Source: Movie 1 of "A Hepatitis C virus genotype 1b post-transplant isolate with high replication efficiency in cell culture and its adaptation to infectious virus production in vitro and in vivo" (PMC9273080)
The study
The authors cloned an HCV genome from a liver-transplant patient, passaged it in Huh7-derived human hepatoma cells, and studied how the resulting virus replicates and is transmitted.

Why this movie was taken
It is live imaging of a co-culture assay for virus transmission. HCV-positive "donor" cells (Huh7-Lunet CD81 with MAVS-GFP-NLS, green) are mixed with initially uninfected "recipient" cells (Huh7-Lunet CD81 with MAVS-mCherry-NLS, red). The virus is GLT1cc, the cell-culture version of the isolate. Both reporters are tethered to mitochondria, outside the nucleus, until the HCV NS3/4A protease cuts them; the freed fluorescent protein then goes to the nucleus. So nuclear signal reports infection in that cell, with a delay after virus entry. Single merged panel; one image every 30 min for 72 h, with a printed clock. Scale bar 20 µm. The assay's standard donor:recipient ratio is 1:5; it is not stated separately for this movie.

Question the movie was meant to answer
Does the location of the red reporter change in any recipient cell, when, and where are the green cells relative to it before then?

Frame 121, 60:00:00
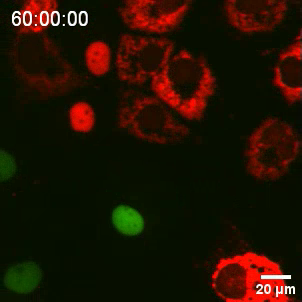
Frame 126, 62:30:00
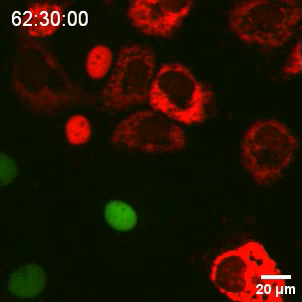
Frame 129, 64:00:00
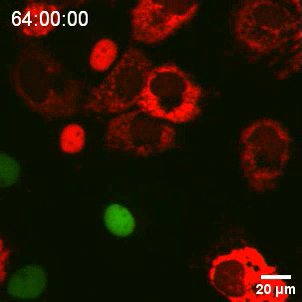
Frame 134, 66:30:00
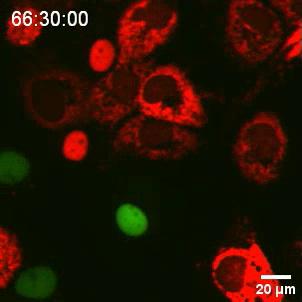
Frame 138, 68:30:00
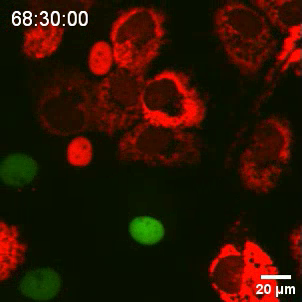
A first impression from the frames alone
A newly infected recipient may become a source within a day of its own conversion. Seen: the daughter near the upper infected nucleus (about 5 µm) gains nuclear mCherry from about 66:00–67:00 and exceeds its cytoplasm by 72:00. Its sister, farther from that nucleus, stays level. Visible donor nuclei are about 90 µm away. Inference: if the sibling was the source, secondary spread follows soon after NS3/4A becomes visible, and the reporter lag from contact could be as short as about 9 h. That is much shorter than the roughly 30 h between donor contact and release in the first case. The mismatch is itself informative, because either dose or route differs or one assumed contact is wrong.

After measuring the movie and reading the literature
A late red nucleus beside an infected cell
In the last six hours one cell lying against a newly infected neighbour gains red signal over its nucleus, but its conversion is not completed on film, two other neighbouring cells brighten too, and it shares ancestry and earlier exposures with the infected neighbour, so a nine-hour infection by that neighbour cannot be claimed.

What cannot be tested comes first: there is no lag calibration for this virus, no membrane label, no antibody arm and no film after 72 h. Source, route and lag therefore stay unproven, and the case is one cell in one movie.

The reader saw a cell next to a newly infected one redden in its nucleus near the end, and asked whether the new infection had already spread, with a lag as short as nine hours.

The nuclear rise is measurable. Signal over its nucleus goes from 44 to 98 between 65:30 and 72:00, while its sister stays near 40. A smooth disc with nucleoli shows that this is nucleus until about 71 h. Empty background is constant and donor green moves by about a tenth.

It is not a completed conversion. In the undisputed case in this movie, nucleus over cytoplasm climbs from 0.5 to nearly 10 while the cytoplasm empties. Here the ratio stays at 0.98-1.14 and the cytoplasm brightens too. The sister (0.89-1.23) and the undivided mother (about 1.1 at 53-54 h) read the same without any surge. Of four unconverted cells measured in the cluster, three brighten over the nucleus at the end, and none converts. Early release and crowding therefore both remain possible. A diffuse cell in S5 holds a strong central signal for hours without a crisp nucleus.

The timing claim weakens on lineage. By eye, the infected pair and this pair are cousins: one cell beside the donor divided at about 19 h; one daughter converted at 38-43 h, the other became the mother of the cell in question. That mother was 11-16 um from an infected nucleus at 53-55 h. Starting the clock at the daughter's birth is arbitrary. From the sibling's first nuclear signal the interval is about 28 h, near the first case and within the authors' 16-48 h, so no mismatch is required. Contact cannot be timed, because infected cells lose visible cytoplasm. Free virus and cells outside the field are not excluded.

The source paper passages read do not mention this cell; it is unmarked in the 72 h still of S7A Fig. The nearest opened paper, PMC8310333, already expects progeny from about 18 h and possible direct spread after about 9 h, so secondary spread within this movie would be ordinary.

Conclusion: nuclear gain partly confirmed, somewhat more likely infection than not; source and route cannot be told; a nine-hour lag is very unlikely.

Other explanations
1. As written: A1a infected A2a after its birth, lag about 9 h. For: nearest infected nucleus, and the nearer daughter is the one that rises. Against: below the shortest lag the source paper quotes (16 h); the visible gap falls to about 4 um only at 61:30, though infected cytoplasm is invisible and contact may start earlier. About 0.04.
2. Exposure of the mother A2 or newborn A2a to the A1 lineage from about 38 h, lag about 10-28 h. For: mostly within 16-48 h; A2 lay close to A1 and its daughters. Against: flat sister. About 0.26.
3. Free virus, or cells outside the roughly 200 um field. For: small field, cells enter and leave. Against: no direct evidence. About 0.25.
4. Shared exposure of ancestor A at 0-6 h. Against: about 60 h lag, outside 16-48 h, and a flat sister. About 0.05.
5. No infection: crowding, thickening, overlap or out-of-focus light. For: N, B and A2a cytoplasm brighten as well; ratio about 1 occurs without conversion in mother and sister; in S5 one diffuse cell holds a centre/periphery ratio of 1.9-2.2 from 65:30 to 72:00 without a sharp nucleus, though its infection state is unknown. Against: smooth nuclear disc with nucleoli in A2a to about 71 h; largest absolute rise of the four cells. About 0.4.

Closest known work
Nearest: PMC8310333 (opened): HCV in Huh7; intracellular RNA rises from about 9-12 h, progeny secretion from about 18 h, cell-to-cell spread could in theory begin after 9 h, and 18 h was used as a lower bound for detecting infection. Same: secondary spread within about a day is expected. Differs: population and fixed-focus kinetics, no single-cell recipient-to-recipient timing. What is left as new: one unfinished, uncertain single-cell candidate in genotype 1b.
PMC9273080 (source, opened): same movie; lag 16-48 h; does not discuss A2a.
PMC12197577 (review, opened): describes MAVS-cleavage reporters; no such lag in the passages read.
PMC2885024, PMC3660333 and PMC13252043: search results only, not opened.
PMC2828266: tried, not readable in this collection.

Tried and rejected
Nucleus/cytoplasm ratio as criterion: rejected, mother and sister also reach 1.0-1.2. Absolute nuclear signal separates A2a from A2b but also rises in N and B. Global gain or background drift: rejected. Automated gap between infected nucleus and target: usable only in frames 107-112 and 124-133; elsewhere segmentation merged with background and the zeros were discarded. Automatic tracing of A1-A2 gaps before 49 h gave only centroids, no gap. Other movies as replicates: rejected, other virus and no clean pair. Six literature searches gave no single-cell recipient-to-recipient lag.

